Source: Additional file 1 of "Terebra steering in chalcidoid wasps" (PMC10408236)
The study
The authors combine video with microscopy and microtomography to study the ovipositor of the parasitoid wasp Lariophagus distinguendus. The terebra (ovipositor shaft) has no muscles of its own; it consists of the 2nd valvula interlocked with the paired 1st valvulae, and the 3rd valvulae sheathe it at rest. The metasoma is the rear body part.

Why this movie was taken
To watch living females attempting to parasitise beetle larvae that are normally hidden in grain. The opening frame shows wasps on grains; the paper uses wheat. The filming chamber has two compartments separated by host-scented blotting paper: female above, weevil larva below (Sitophilus granarius in the caption, S. oryzae in the methods). The front is a glass coverslip. Colour camera on a stereomicroscope, LED light, no stain or fluorescent marker. It is a set of video sequences, so expect changes of view. No clock or scale bar is visible in the frames supplied; frame interval and playback speed are not stated. The compartment notches are about 4 mm in their longest dimension.

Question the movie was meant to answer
How does the female use her terebra and its separate parts around a concealed host, and does its shape or orientation change?

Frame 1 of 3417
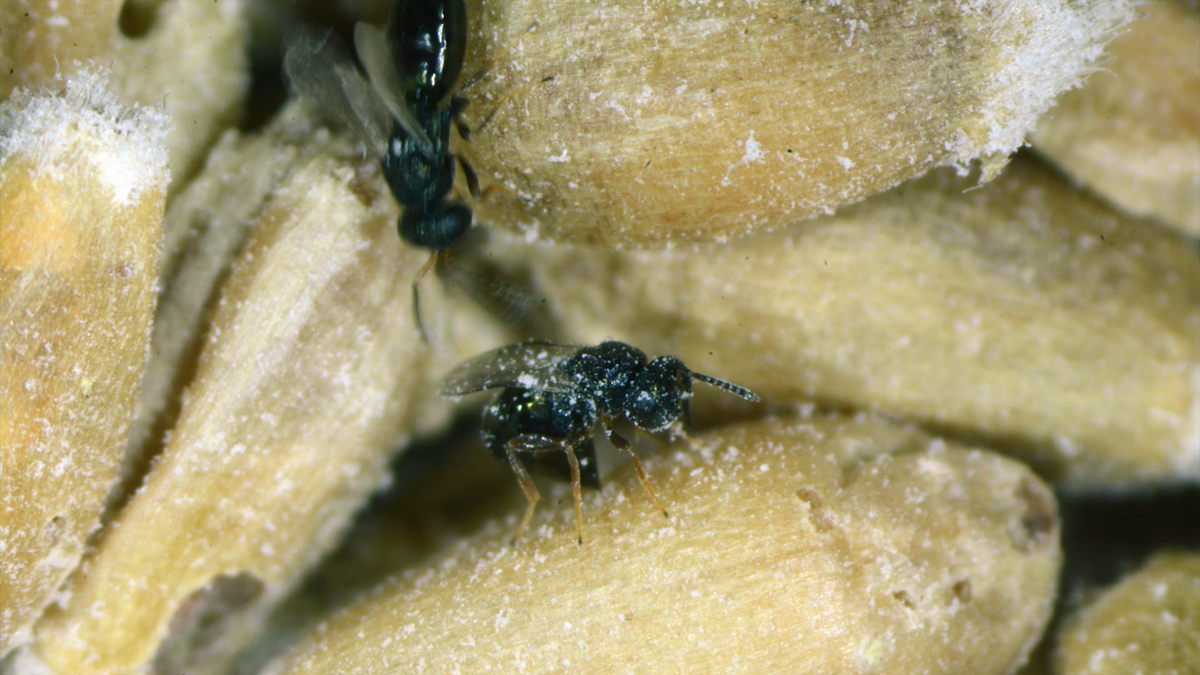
The system is a parasitoid wasp and a host she cannot see: a female *Lariophagus distinguendus* has to reach a weevil larva sealed inside a wheat grain. Her tool is the terebra, a composite shaft in which the 2nd valvula interlocks with the paired 1st valvulae, with the 3rd valvulae sheathing it at rest. Because the shaft has no muscles of its own, muscles at its base inside the metasoma must drive it, sliding the valvulae along one another. In related parasitoids, females drum with their antennae, drill, sting and paralyse the host, then lay an egg beside or on it. Sensilla on the terebra probably guide the search. The later chamber replaces the opaque grain with blotting paper and glass, to show whether the shaft bends, turns or moves its parts separately around the larva.

For now, two wasps are on intact grains, where any drilling inside would be hidden. One stands side-on with legs braced, metasoma low against the seed and fine dust, probably flour or frass, on her cuticle; the other faces head-down between kernels. Cavities in some grains fit weevil damage. A dark projection beneath the nearer wasp's metasoma could belong to a drilling posture, but no exposed terebra can be resolved, so I cannot say that she has begun.

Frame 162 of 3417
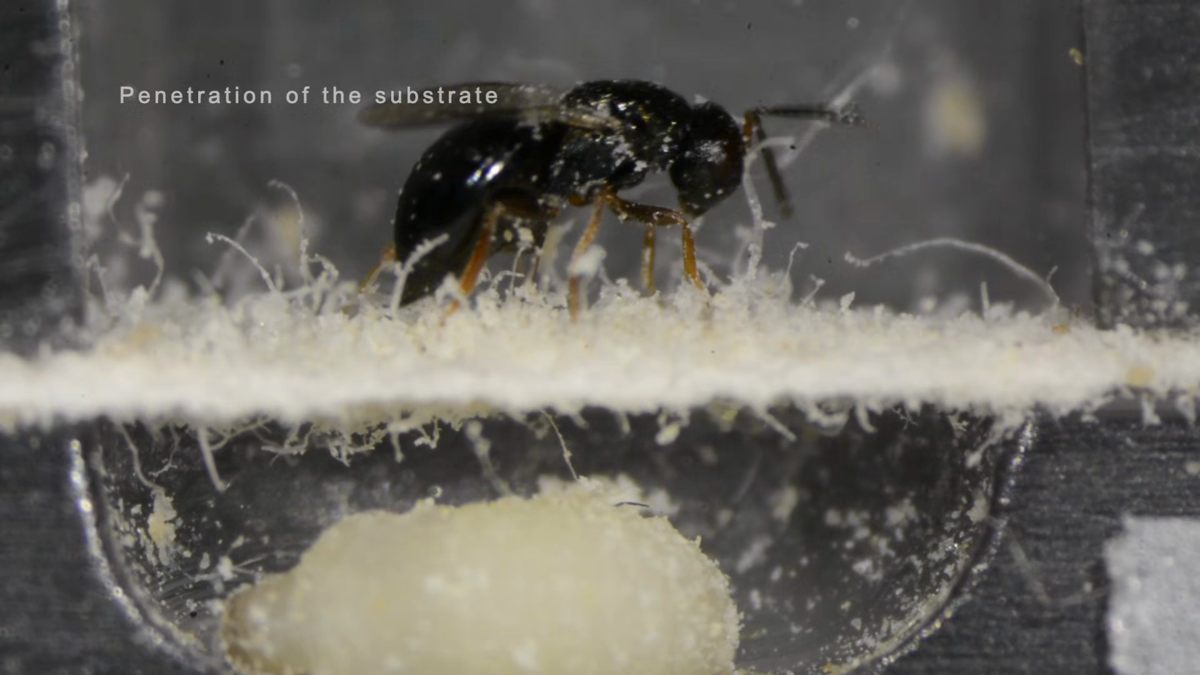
The female moves from walking to a posture suited to drilling through the host-scented paper, with the weevil larva in the compartment below. Her metasoma is first held nearly level. She then straightens her legs and curls it down, so a dark ventral wedge points at the paper. After a cut, she faces the other way, with her metasoma steeply arched and its end among the surface fibres, under the caption "Penetration of the substrate". The posture probably sets the terebra nearly upright, so that leg bracing and metasomal pressure push along the shaft and not across it. In other parasitoids, alternating slides of the valvulae help cut into the substrate.

I cannot make out a shaft tip emerging below; the strands there are paper fibres, so the depth reached is unknown. The larva, a legless grub with a brown head, shows no clear response. The wasps on the grains served only as a title shot and showed no change of posture, so that view does not tell whether one was drilling.

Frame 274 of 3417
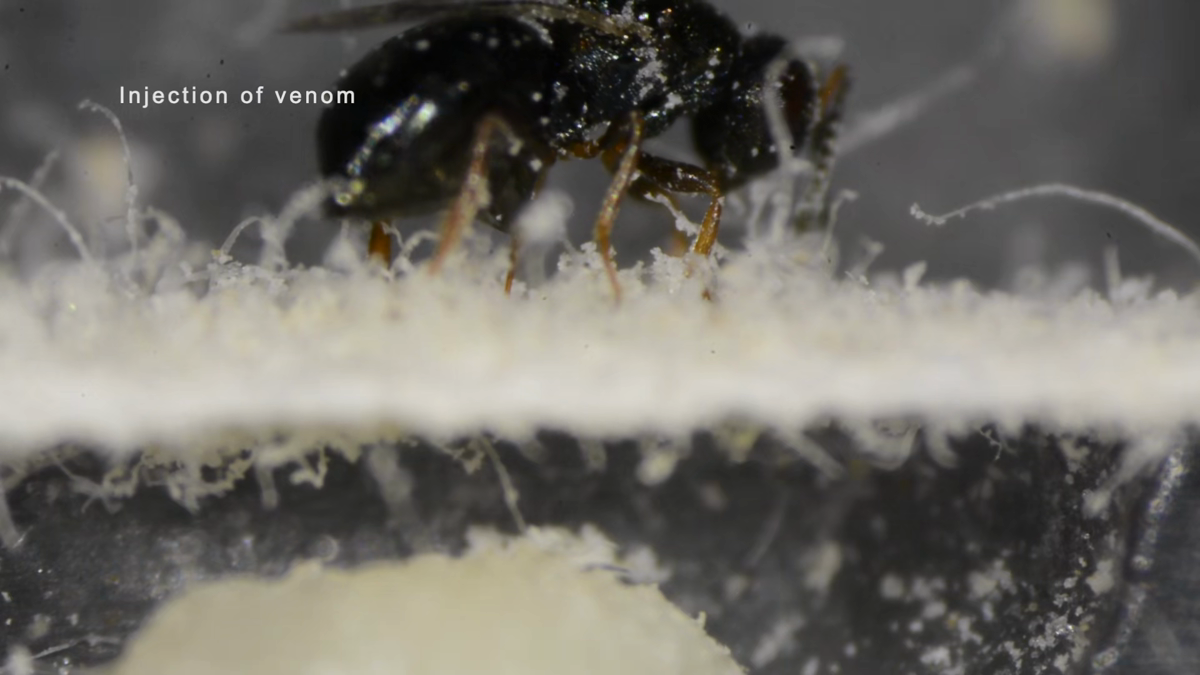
The female seems to go from placing the terebra to pressing it in. Her metasoma tip lifts from the paper fibres, curls down again, then makes smaller up-and-down movements as she plants her legs and lowers her antennae. These strokes probably let muscles at the terebra's base, helped by body weight, work the interlocked valvulae through the paper. After a cut to a closer view, the metasoma is more level with its tip clear of the surface, and a thin amber line runs down from its ventral bulge. It could be the terebra, freed from its sheath as in other drilling chalcidoids, but a far-side leg is not excluded. If it is the shaft, the earlier reading needs refining: the drill leaves mid-ventrally, not at the lowered tip.

The caption now reads "Injection of venom", yet no tip is resolved below the paper; the prominent strand there holds its place and is probably fibre. The larva's outline is unchanged, so neither sting nor paralysis can be confirmed.

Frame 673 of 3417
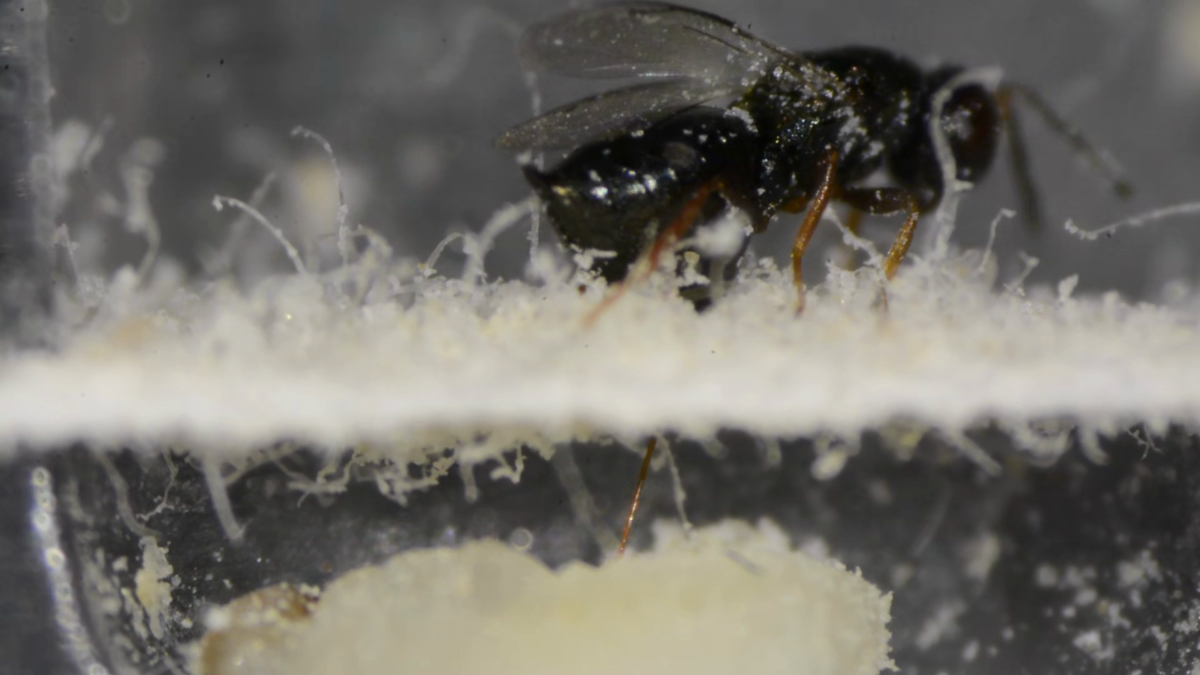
The female pushes her terebra through the paper, touches the larva, then bends the shaft in opposite directions over it, direct evidence that she can steer it inside a hidden space. Under the venom caption, the amber shaft emerges below her mid-ventral wedge, supporting the mid-ventral exit suggested earlier, and its tip meets the larva's outline. The larva shifts and changes shape strongly, and the shaft is drawn back into the paper. That contact could be the sting, but no puncture or venom is visible.

After a cut, captioned for host assessment and then bending, the shaft swings about one exit hole between a rearward slant of about 30° and nearly upright. It also bows: on headward reaches its lower end turns through up to about 40° relative to its top, and on some rearward reaches it curves the other way. Her metasoma is raised for rearward reaches and curled down for headward ones, so tilting probably sets direction while sliding valvulae add the bow; pressure from the host could contribute. The separate valvulae cannot be resolved here.

The larva keeps changing outline during much of the bending and is nearly still later, which fits paralysis, but cuts hide how long this took.

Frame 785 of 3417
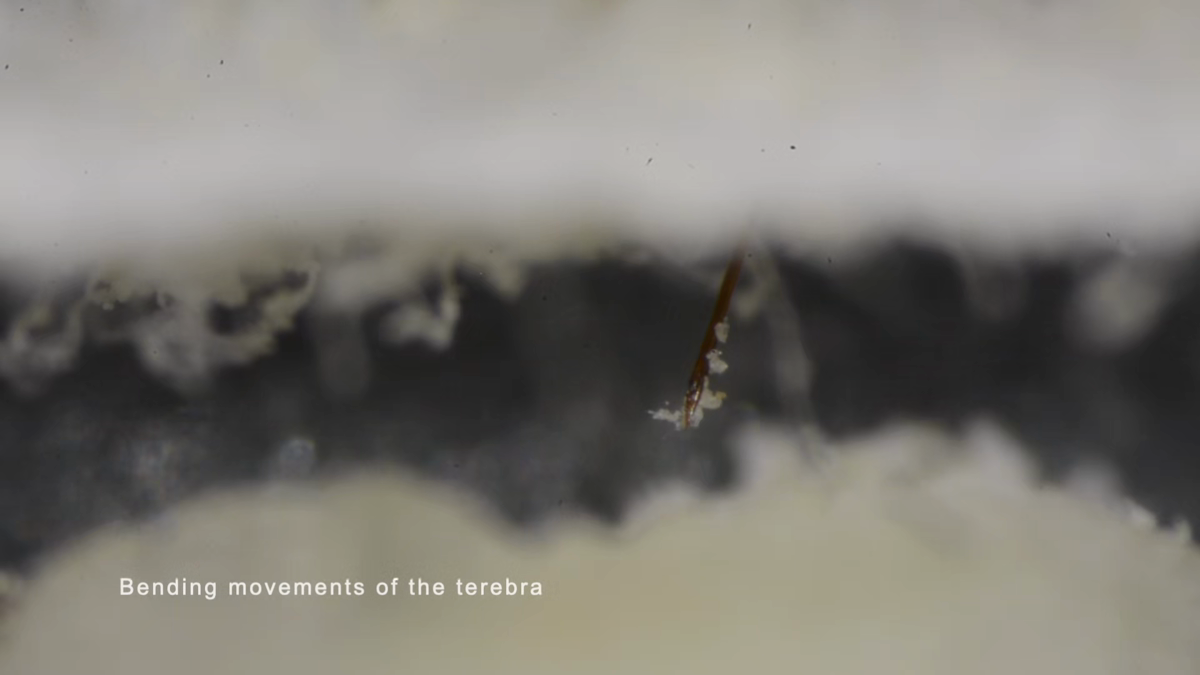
The female alternates partial withdrawal with renewed probing, so she probably revisits the larva through the existing hole. She first stands high, with a bare stretch of shaft visible above the paper and almost none below; this is the clearest view yet of the terebra out of its sheath. She then lowers her metasoma until the ventral wedge meets the fibres, and the shaft reappears below, slants rearward to the larva's surface, then swings steeper while still reaching it. Whole-body lifting and lowering thus sets much of the depth.

The larva keeps its outline throughout, which again fits paralysis without proving it.

After a cut to higher magnification, captioned for bending, the tip hangs free above the larva with pale particles, perhaps flour or paper, stuck to it. The shaft is only faintly curved here, so this frame alone does not show active bending. Fine lines near the tip may be valvula edges; sliding of the 1st valvulae against the 2nd could bend the shaft without muscles inside it.

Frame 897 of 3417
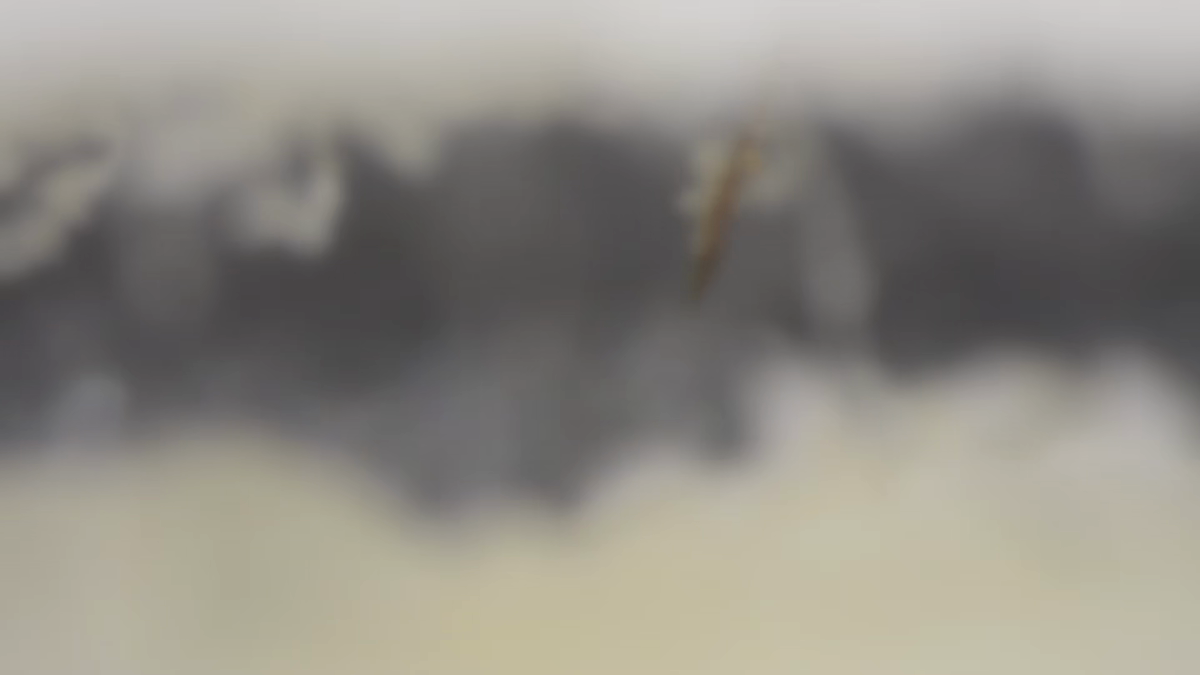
The female works her terebra in quick strokes through one hole and pushes it well past the larva's visible edge. The free-hanging shaft lengthens until its whole flake-coated end is lost behind the host's outline. She then draws it back with the same flakes in nearly the same places, swings it rearward and reaches again. The flakes were therefore hidden, not rubbed off. Their survival suggests that this stroke ran beside or behind the larva and not through its cuticle, though the path itself is out of sight.

The shaft pivots at the hole between steeper and more rearward lines. It stays almost straight in most positions, so tilting at the base could set them; one rearward reach bows gently, much less than the arcs made earlier over the larva. The flakes also change side, which could mean rotation on the long axis.

The larva does not move as the shaft comes and goes, consistent with paralysis, and no puncture is visible.

After a cut to a closer, defocused view, the shaft is short and particle-laden again, so that retraction cannot be timed.

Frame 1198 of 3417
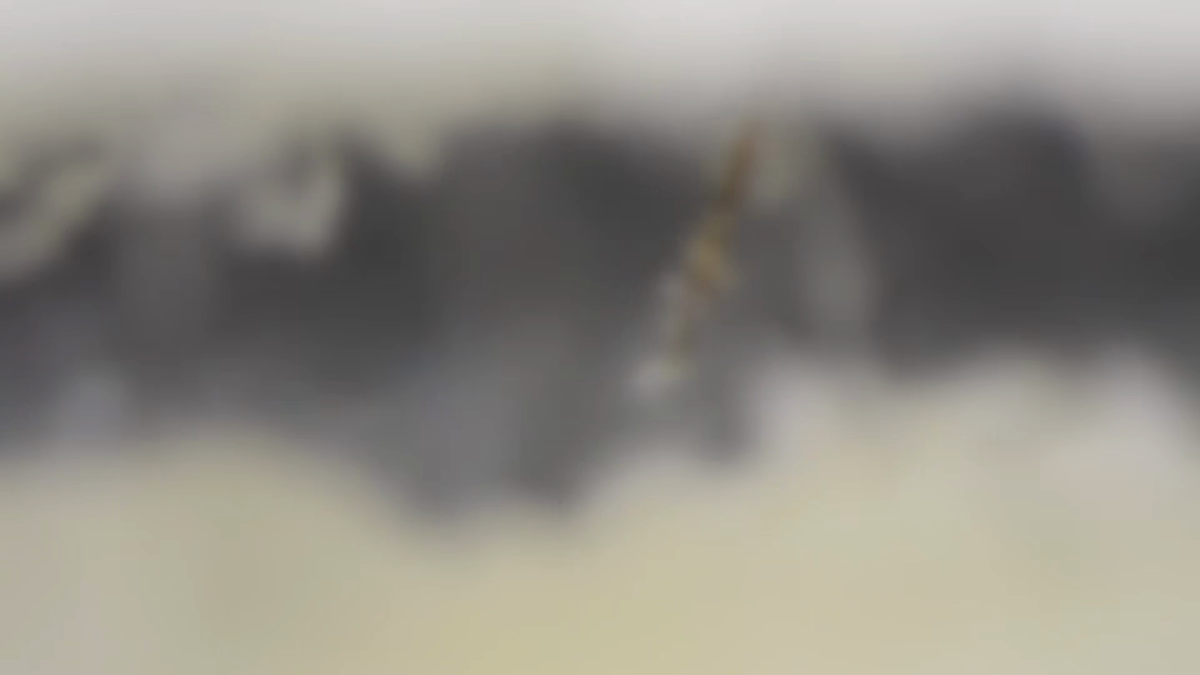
The female slides the parts of her terebra along one another, the first direct view here of separate valvula movement. Three times in quick succession a smooth blade runs several shaft widths beyond the toothed, flake-covered point of the shaft to the larva's outline. Between these thrusts, and after the last, it is back in line with the point. The flakes above the point stay put, so foreshortening or a push of the whole shaft cannot explain it. In a related chalcidoid the 2nd valvula carries the sawteeth and the 1st valvulae lack them (PMC12376389), so the sliding blade is probably one or both 1st valvulae.

Before this, she makes short strokes above the larva while the attached bead and flakes move between the shaft's edges and its face and back again. That fits turning on the long axis better than slipping.

A clear, rounded bleb also forms at the tip, first as a pale trace, then larger than the tip itself. It is out of sight whenever the blade reaches the host and is present again on the retracted tip. Fluid leaving the canal could make it, as secretion, venom or host haemolymph on the shaft; an egg or a clinging film is not excluded. The final blur hides its fate.

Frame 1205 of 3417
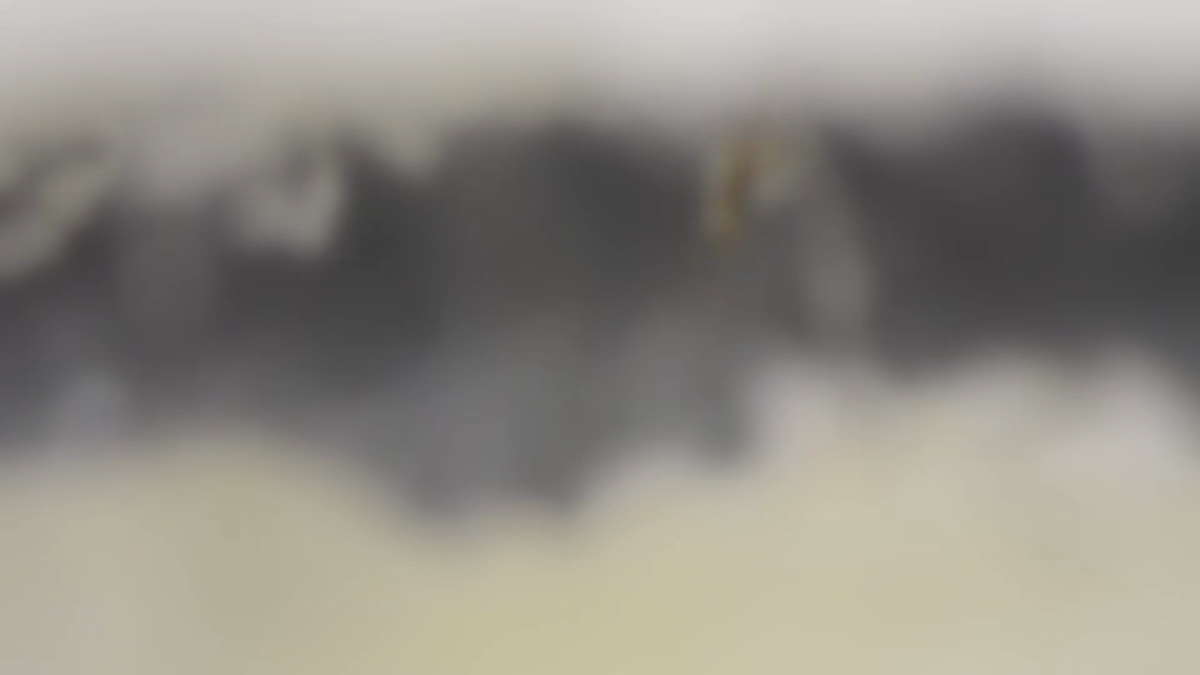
The female's terebra is next seen with only about half of its former length below the paper, but how it got there is not shown. The change falls inside a blurred edit: the whole view, fibres included, dissolves out of focus with the shaft long and continues with it short. The fibres around the hole and the larva hold their places and the slant barely changes, so she is using the same hole on the same host. She has probably pulled the shaft back along its own axis, by lifting the metasoma, by muscles at the terebra's base, or both. Her body is out of view, and no speed can be given because time may have been left out.

The clear material no longer hangs in the gap, and no droplet or strand can be seen on the larva. It may have gone up with the tip, been smeared along the shaft or been lost during the missing time, so this interval neither supports nor excludes a feeding tube.

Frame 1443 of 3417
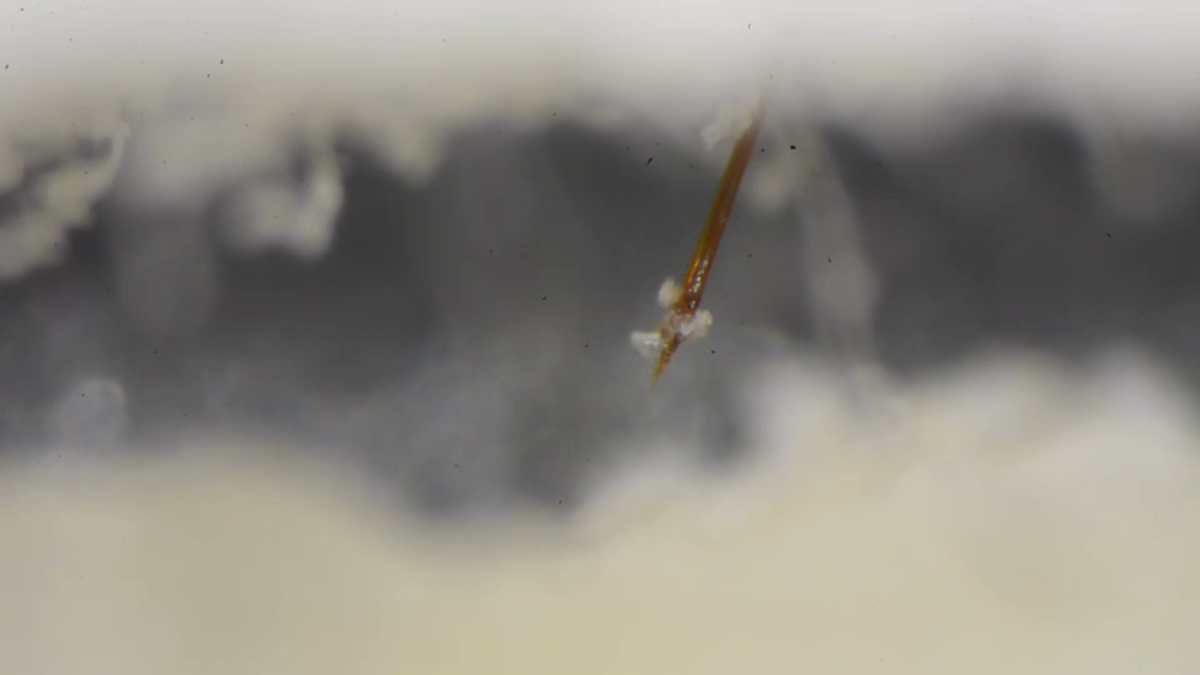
The female alternates long strokes with axial turning of her terebra, all through the same hole. From a short start she extends it to the larva, swings it rearward, where it bows gently, then steepens it and works it up and down against the host. An attached flake travels along with the shaft, so these strokes move it as a unit, driven by metasomal movement or by muscles at its base. She then withdraws to a short, free-hanging position.

There the shaft turns back and forth on its long axis. A clear flake beside the tip and a smaller one higher up change sides together at least four times, while a third clump moves to the opposite side, and each return restores the earlier arrangement. Loose particles would not slip and come back like this. Turning could point the cutting edges or a curved shaft in new directions.

The caption names bending, but most positions are nearly straight, so pivoting at the paper explains much of the swing.

The clear body keeps an irregular edge as it turns, which weakens my reading of the earlier bleb as free fluid: it may be clinging debris or setting secretion. The larva does not move throughout.

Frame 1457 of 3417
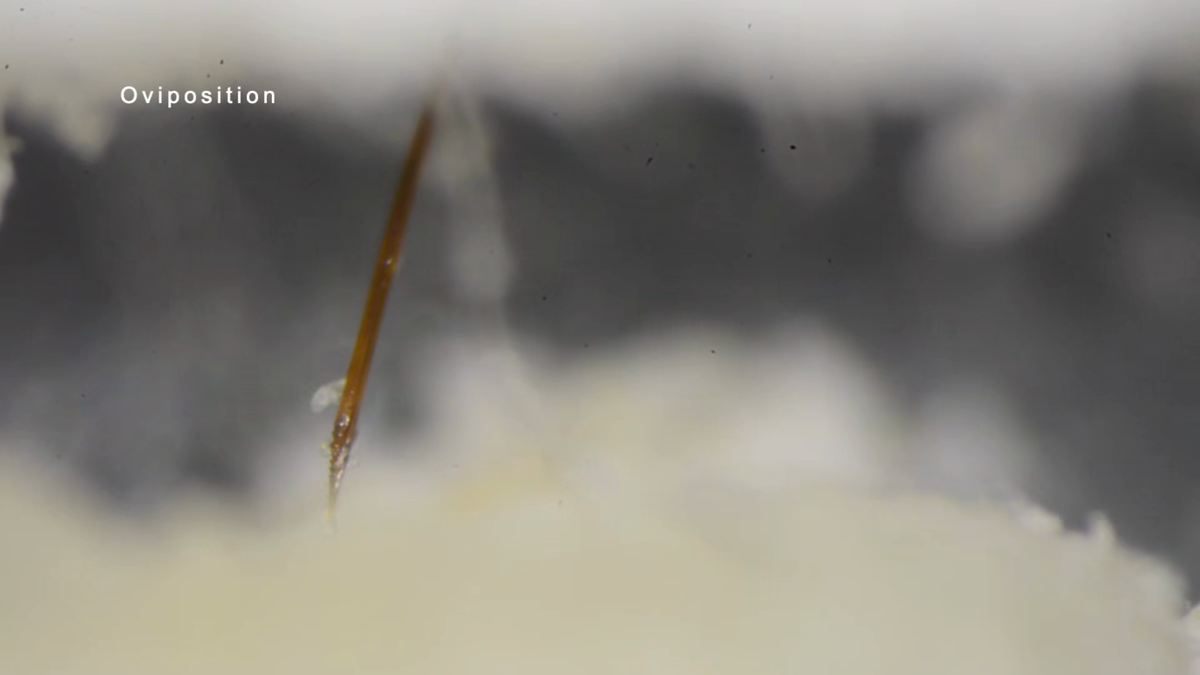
The female now holds her terebra with its tip at the larva's surface, where an egg could be placed, and the caption names oviposition. The view changes through a blurred transition, so how she got here cannot be timed. The strand beside the shaft and the host's pale hump suggest the same hole and the same larva. The visible shaft is about one and a half times its earlier length, slightly steeper and still nearly straight, and most of its debris has gone.

Within the new sequence, the tip edges slightly closer to the host and the one remaining flake moves the same way, perhaps farther. This fits a small push from the base; the flake's travel could reflect slip or sliding valvulae. The rough edge near the tip may be cutting teeth or residue.

No egg is visible. In other parasitoids, a deformable egg is squeezed down the narrow canal, probably helped by alternating valvula movements. The larva keeps its outline, as a paralysed host would.

